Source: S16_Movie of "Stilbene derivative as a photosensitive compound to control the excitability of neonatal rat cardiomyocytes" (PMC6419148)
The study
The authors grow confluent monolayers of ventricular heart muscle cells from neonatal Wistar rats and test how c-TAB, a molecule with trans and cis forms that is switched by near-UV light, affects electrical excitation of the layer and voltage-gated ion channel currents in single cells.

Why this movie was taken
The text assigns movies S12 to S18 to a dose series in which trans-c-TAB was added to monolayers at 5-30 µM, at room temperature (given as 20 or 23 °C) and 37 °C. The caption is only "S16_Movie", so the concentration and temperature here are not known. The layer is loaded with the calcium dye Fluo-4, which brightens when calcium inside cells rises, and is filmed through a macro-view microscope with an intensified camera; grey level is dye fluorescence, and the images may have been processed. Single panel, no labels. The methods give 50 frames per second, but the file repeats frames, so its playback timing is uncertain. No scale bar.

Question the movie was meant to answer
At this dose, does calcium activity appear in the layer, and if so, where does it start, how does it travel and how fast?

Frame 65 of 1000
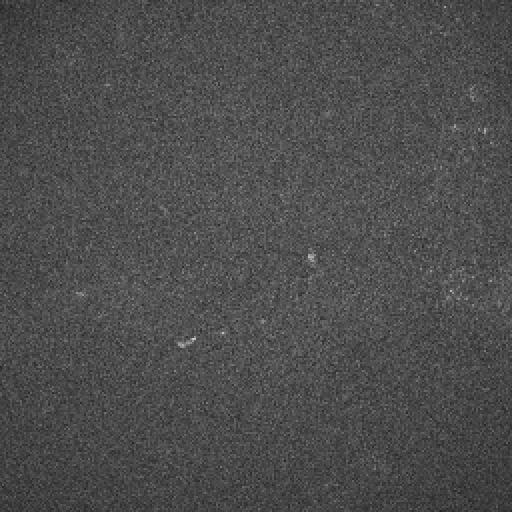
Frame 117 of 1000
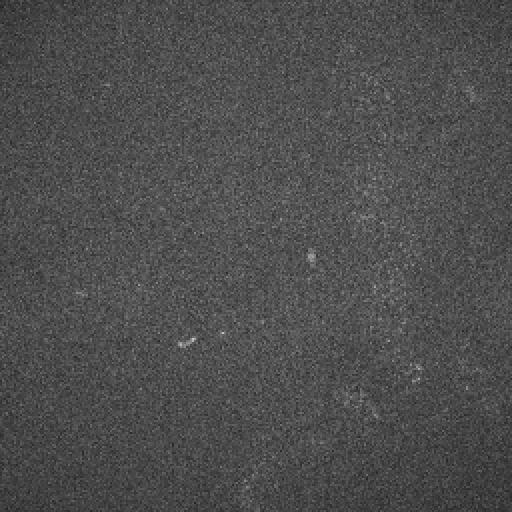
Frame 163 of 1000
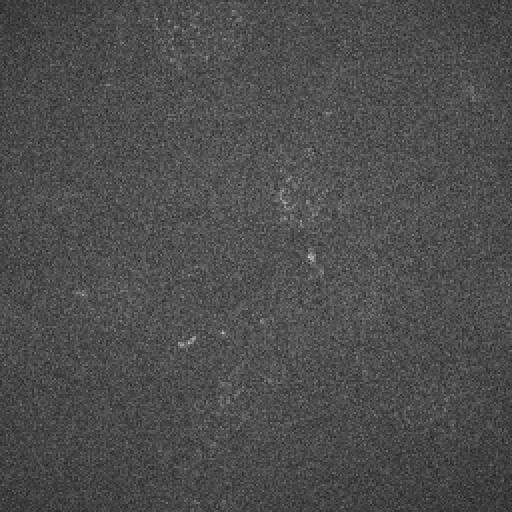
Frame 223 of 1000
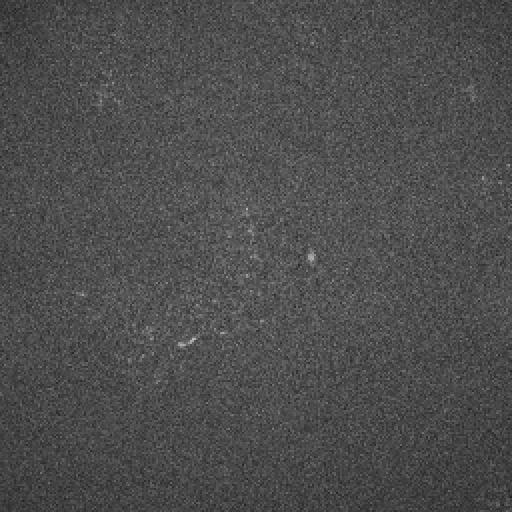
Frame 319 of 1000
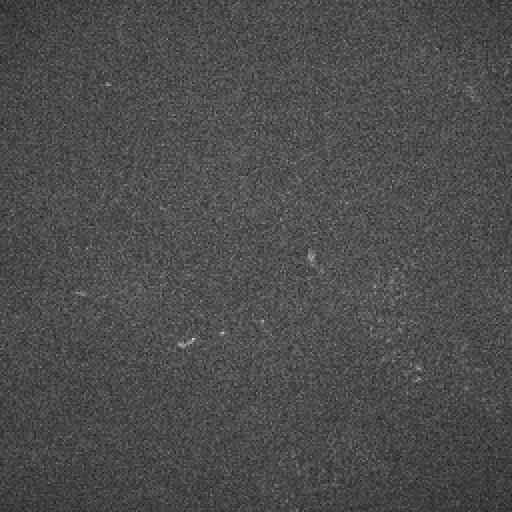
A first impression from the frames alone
The layer may run a three-beat conduction cycle under a nearly constant drive. Seen: the right margin fires about every 204 frames, but the path used seems to repeat every third wave. Waves 1 and 4 fill the right-of-centre band, are joined by the lower-edge front and cross to the left, and the lower right corner lights afterwards (near 207 and 815-829). Waves 2 and 5 lose their upper limb. Wave 3 fills the band, lacks the lower-edge front and stops near the centre. A small inner limb of the upper-edge activity is visible at 428 and 628, and something similar at frames 3-29, but not at the matching times after waves 1 and 4. The wave before the recording may therefore have been of the wave-3 type. Inference: local recovery close to the drive interval can lock tissue into repeating sequences of success and failure, which would be more orderly than random dropout. Exceptions: the lower-edge front enters in wave 2 but not wave 5, the corner also fires near 977, and wave 5 has a late detour. Fewer than two full three-beat cycles were recorded.

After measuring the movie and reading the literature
Drugged heart-cell layer drops some waves locally
In one film of a rat heart-cell layer slowed by the drug c-TAB, one zone carried three of five waves on time and missed the second and fifth while tissue beside it carried all five, but other regions broke the three-beat order and five waves are too few to show a repeating cycle.

The test that the claim most needs, many beats from one layer, cannot be run: the movie holds five waves. A random order of three successes and two failures repeats perfectly two times in ten, and the wave-pairing test cannot go below p = 0.067. The three-beat cycle is therefore not shown.

What is seen is narrower. The supplement labels the layer 20 uM trans-c-TAB at 37 C. The right margin fires at intervals of 197, 208, 204 and 206 frames. The lower band follows 5 of 5 waves; the mid band and centre follow waves 1, 3 and 4 on time and miss 2 and 5. The two failures stop at nearly one line, 64 shared grid cells in a union of 73. The layer's activity resembles itself most after three beats (0.67, against 0.47 and 0.52).

Other regions disagree. The lower edge fires on wave 2 but not 5; the upper left misses only after wave 4; the lower left fires only after wave 4; wave 5 takes a late detour. Wave 3 is nearly as like waves 1 and 4 as they are like each other, so two classes fit better than three.

The best reading is a zone close to its conduction limit. From wave 3 to wave 4, the mid band and centre gain 7-8 frames of delay over the limb that feeds them, at every threshold and by cross-correlation, in 48 of 48 and 80 of 80 cells. The next wave fails. That is Wenckebach-like, but it is one sequence, and the delay is absent in the upper-right band, lower right and upper edge. The measurement most against a simple recovery account is that the last conducting cells saw 203-204 frames before wave 4, which passed, and 206 before wave 5, which failed. Recovery on the far side could still explain it, but that due time is inferred. Evidence for an earlier, unseen cycle conflicts. I give the local reading 45%, irregular dropout 35%, and a whole-layer cycle 8%.

No sister movie shows a three-beat order (0 of 5). At 10 uM the right margin and lower band respond on about half of the beats while the centre responds to 14 of 14. The no-drug control is not clean, since its right margin responds to about 6 of 17 beats, so a drug cause is untested. The paper plots velocity only (Figure 5) and does not mention rhythm or block. The nearest opened work is a cable model giving 3:2 block near critical excitability (PMC2720971). What remains new is one possible local example.

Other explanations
1. Irregular dropout at fixed weak sites, no lock: 35%. For: other regions break the order; chance repeat 2 of 10; S17 shows no three-beat preference (0.457, 0.505, 0.478) and its mid band goes roughly 1 1 0 0 1; limb intervals do not predict failure. Against: nearly the same stopping line in W2 and W5; W4's added delay.

2. Several off-screen inputs, return waves or collisions setting the pattern: 12%. For: upper-edge intervals 212, 203, 196, 196 differ from the right margin; in S15 a wave from the left reached the mid band at 413, before the right-margin wave at 427. Against: no front seen in the mid band between W1 and the failed W2.

3. Early drive beat as sole cause: 5%. For: W2 came early (197). Against: W5 at 206 failed, W4 at 204 passed.

4. Three-beat cycle of the whole layer, as proposed: 8%. It overlaps with the local reading; the counter-examples are four regions or events.

5. Fixed defects of the culture unrelated to drug: cannot be separated. The no-drug S12 right margin already responds to only about 6 of 17 beats (threshold detector, may undercount).

6. Imaging artefact: below 2%; adjacent zones fire normally in the same frames.

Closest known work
Nearest opened: PMC2720971, a one-dimensional excitable-cable model under periodic pacing; near critical excitability it gives 2:1, 3:2 and 4:3 block, then alternans. Same: N:M failure near the propagation limit. Different: model, uniform cable, paced. Left as new: a possible local example in a drugged two-dimensional cell layer, seen in one five-wave movie.

PMC6419148 (opened): source; same movie, velocity only.

PMC4807758 (opened): azoTAB, the related azobenzene compound, suppresses Na and Ca currents and lowers the safety factor for conduction in rat heart cells; no beat-order result in the passages read.

PMC8274935 (opened): lidocaine rate-dependence model; no match for Wenckebach, 3:2 or conduction block.

PMC8485820 and PMC11604727 (abstracts only): clinical 3:2 and 4:3 Wenckebach; group beating described in 1873.

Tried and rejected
Whole-layer three-beat cycle: regions disagree. Wave-label permutation: floor 0.067. Drive interval as cause: W4 at 204 passed, W5 at 206 failed. Interval at the last conducting cells as cause: 203-204 passed, 206 failed. Unseen wave before the recording as a second cycle: evidence conflicts. Three-beat order in sister movies: none. Clean no-drug control: not obtained, S12 right margin about 6 of 17. Dose-dependent locking ratio, suggested in my first draft: dropped. S14 does show a two-beat pattern in part (right margin 7, limb 8, lower band 9 of about 14; mid band and centre 14 of 14), but one movie per dose cannot support a dose trend. Delay-then-drop test in S15 and S17: not testable, too few conducted pairs. Same-field registration: zero shift for S12, S14, S15 and S17 with weak correlation (0.13-0.15), S18 unregistered; 'same layer' is probable, not shown. No calibration to seconds or millimetres.

